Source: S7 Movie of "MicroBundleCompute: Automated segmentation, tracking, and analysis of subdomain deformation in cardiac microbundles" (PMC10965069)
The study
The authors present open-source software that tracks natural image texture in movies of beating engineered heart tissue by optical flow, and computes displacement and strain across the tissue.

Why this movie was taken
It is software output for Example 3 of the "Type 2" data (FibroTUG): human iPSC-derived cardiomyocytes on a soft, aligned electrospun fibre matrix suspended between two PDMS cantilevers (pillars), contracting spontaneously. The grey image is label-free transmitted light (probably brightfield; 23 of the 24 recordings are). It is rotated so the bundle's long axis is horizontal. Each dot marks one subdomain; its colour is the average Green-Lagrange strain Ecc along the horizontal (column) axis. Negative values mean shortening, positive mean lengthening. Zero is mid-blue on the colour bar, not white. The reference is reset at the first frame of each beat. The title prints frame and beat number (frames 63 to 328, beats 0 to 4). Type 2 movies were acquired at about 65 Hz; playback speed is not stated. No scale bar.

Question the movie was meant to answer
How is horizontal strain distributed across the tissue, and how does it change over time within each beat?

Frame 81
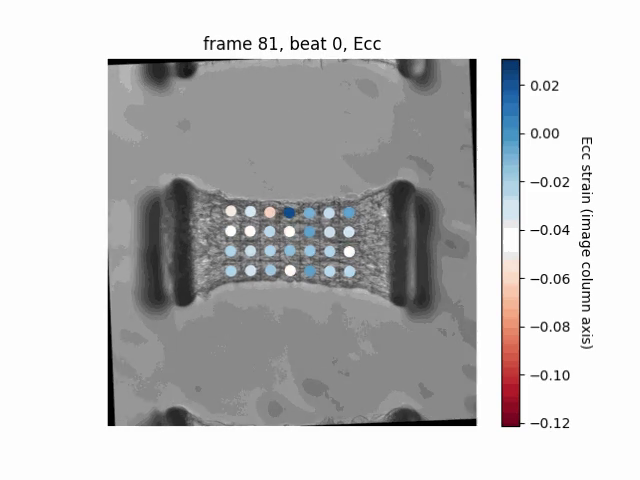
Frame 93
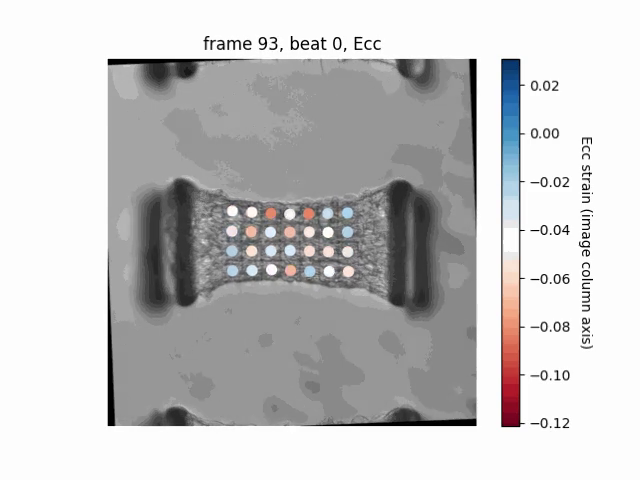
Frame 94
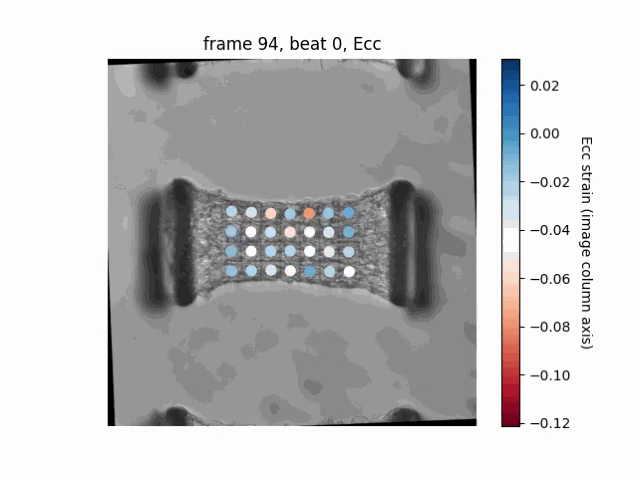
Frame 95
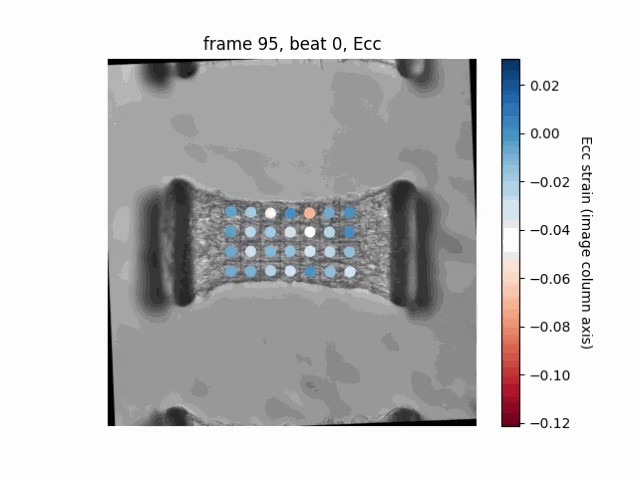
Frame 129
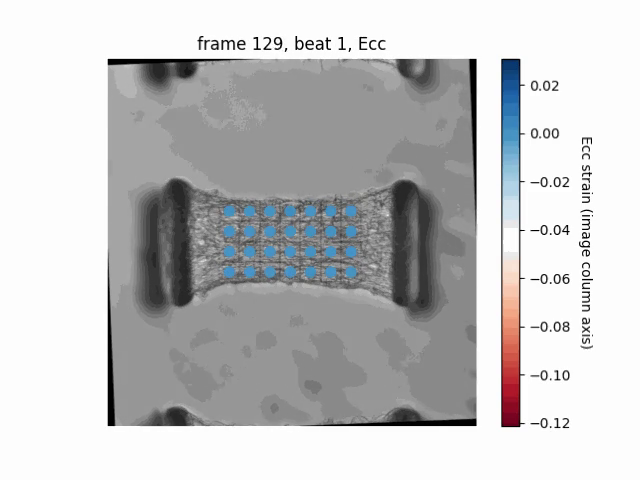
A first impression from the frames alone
The same upper-edge cells are stretched 2-3% at the start of every beat before they shorten. Seen: this site is already positive at the onset frames (clock 78, 131, 184, 237), reaches about 2-3% stretch, then reverses to about 5% shortening while the hot spot beside it keeps deepening. The pattern repeats in all five beats. Inference: cells that build force late or weakly are pulled out by series partners, a small-scale analogue of early-systolic prestretch in a dyssynchronous ventricle. Some of the tissue's shortening is then internal and never reaches the pillars. The reversal against a still-pulling neighbour suggests active force arriving late rather than passive recoil. Opposite-signed neighbours could also come from texture mistracked across a shared subdomain boundary.

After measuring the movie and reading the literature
One spot is tracked as stretching before shortening
In a beating strip of lab-grown human heart muscle, the tracking software reports that one patch at the edge stretches 2-3% at the start of all five beats and then shortens; the paper plots this for one beat without comment, and a second tracking of the compressed movie supports the stretch only weakly.

What could not be tested comes first. Whether cells really lengthen needs the raw movie with a shifted grid, or a sarcomere or calcium reporter; neither was available. The nearest substitute, retracking the compressed grey image beat by beat, put one site (A4) above +1% in only 2 of 5 beats, though positive in 4 of 5.

In the software's own output the observation is clear. At the start of 5 of 5 beats, 1 of 28 subdomains, A4 in the middle of the upper edge, reads +2.2 to +2.9% while the bundle mean is about -2.4%. It then shortens to about -5%, beside A3, which reaches about -11%. Pooled over beats, my second tracker gave +1.8% at A4, the most positive of 28, but agreed only moderately with the software overall (r=0.41), did not recover A4's later shortening, and showed a narrow signal that faded when the window was moved off the edge. Elsewhere the software leaves errors of 2-3% at the end of a beat, and in the authors' synthetic test the worst-tracked site was also upper-row and middle, biased towards too little shortening. An edge-tracking artefact is therefore a serious rival.

The second tissue opened, Example 5, behaves alike: 1 of 14 subdomains, B6, rises early by +0.7 to +1.1% in 5 of 5 beats and then shortens to -5%, next to the strongest site, B5. The displacement movie of the first tissue shows an early-moving edge block, but shares its tracking.

The best reading is that a small region makes force later or more weakly than its strong neighbour and is pulled out before it shortens. Cause and mechanism are untested. The lag of about 0.1 s over one tile would mean conduction near 0.4 mm/s, which is implausible, so the comparison with an electrically dyssynchronous ventricle holds for the waveform, not the cause.

The source paper plots the beat-0 curve in Fig 6b-iii and Fig S2_2; I found no comment on it in the text read, and the pillar-force figure carries no regional information. The nearest known result is a chain model and monolayer study in which weaker cardiomyocytes are stretched by stronger neighbours; prestretched late-activated ventricular wall and sarcomere tug-of-war are related. What is left is a modest new instance at one fixed site in each of two soft-matrix tissues.

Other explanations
1. Edge-tracking artefact (edge halo, out-of-plane or lateral motion), about 38%. For: signal strongest in the top few pixels; weak per-beat retest; in the authors' synthetic Type 2 test the largest error also lies in an upper-row middle subdomain, where tracking under-reads shortening by roughly 0.015 at peak, i.e. biased positive. Against: that synthetic curve never goes positive at onset; two trackers agree on A4 when beats are pooled.
2. Grid-boundary effect at A3/A4, about 7%. For: values depend on window position. Against: the displacement step also appears in S6, which has no grid.
3. Passive patch, about 5%. For: the second tracker does not see later shortening. Against: the software gives about -0.05 in all five beats.
4. Colour misreading, slow drift or beat-reset error. Essentially excluded by the match to the published curve and by timing within five frames of onset.

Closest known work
Nearest: PMC9299844 (opened, passages): hiPSC-CM monolayers and a short-chain model in which strong cells shorten and adjacent weaker cells are stretched within one contraction, with uniform action potentials. Same mechanism; differs in rigid substrate (absent on soft) and in not being a microbundle.
PMC10965069 (opened; source): same trace, beat 0, not interpreted.
PMC4512705 (opened, passages): late-activated ventricular wall is prestretched, then shortens strongly. Same waveform; organ scale, electrical cause, and much deeper later shortening than A4's.
PMC13574337 (opened, passages): sarcomere tug-of-war with elongation past rest length; smaller scale, largely stochastic from beat to beat, whereas A4 is fixed.
PMC13492994 (opened, passages): same group, asynchrony metrics over 670 tissues; no early stretch in the passages read.
PMC11653763 (opened, passages): FibroTUG contractility and calcium; no regional prestretch in the passages read.
Left as new: only that the pattern sits at one fixed site per tissue, beside the strongest shortening site, in two soft-matrix microbundles.

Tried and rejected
Strain from dot-centroid spacing: too noisy and step-like. Translation-only masked correlation: outliers of 4-6 px at the upper edge. S6 absolute displacement as strain: mixes directions, used only to locate the step. A first S6 band analysis returned no output and was rerun. Per-beat retracking: weaker than the pooled fit and reported as evidence against. Literature searches found no direct match for prestretch in engineered heart tissue.

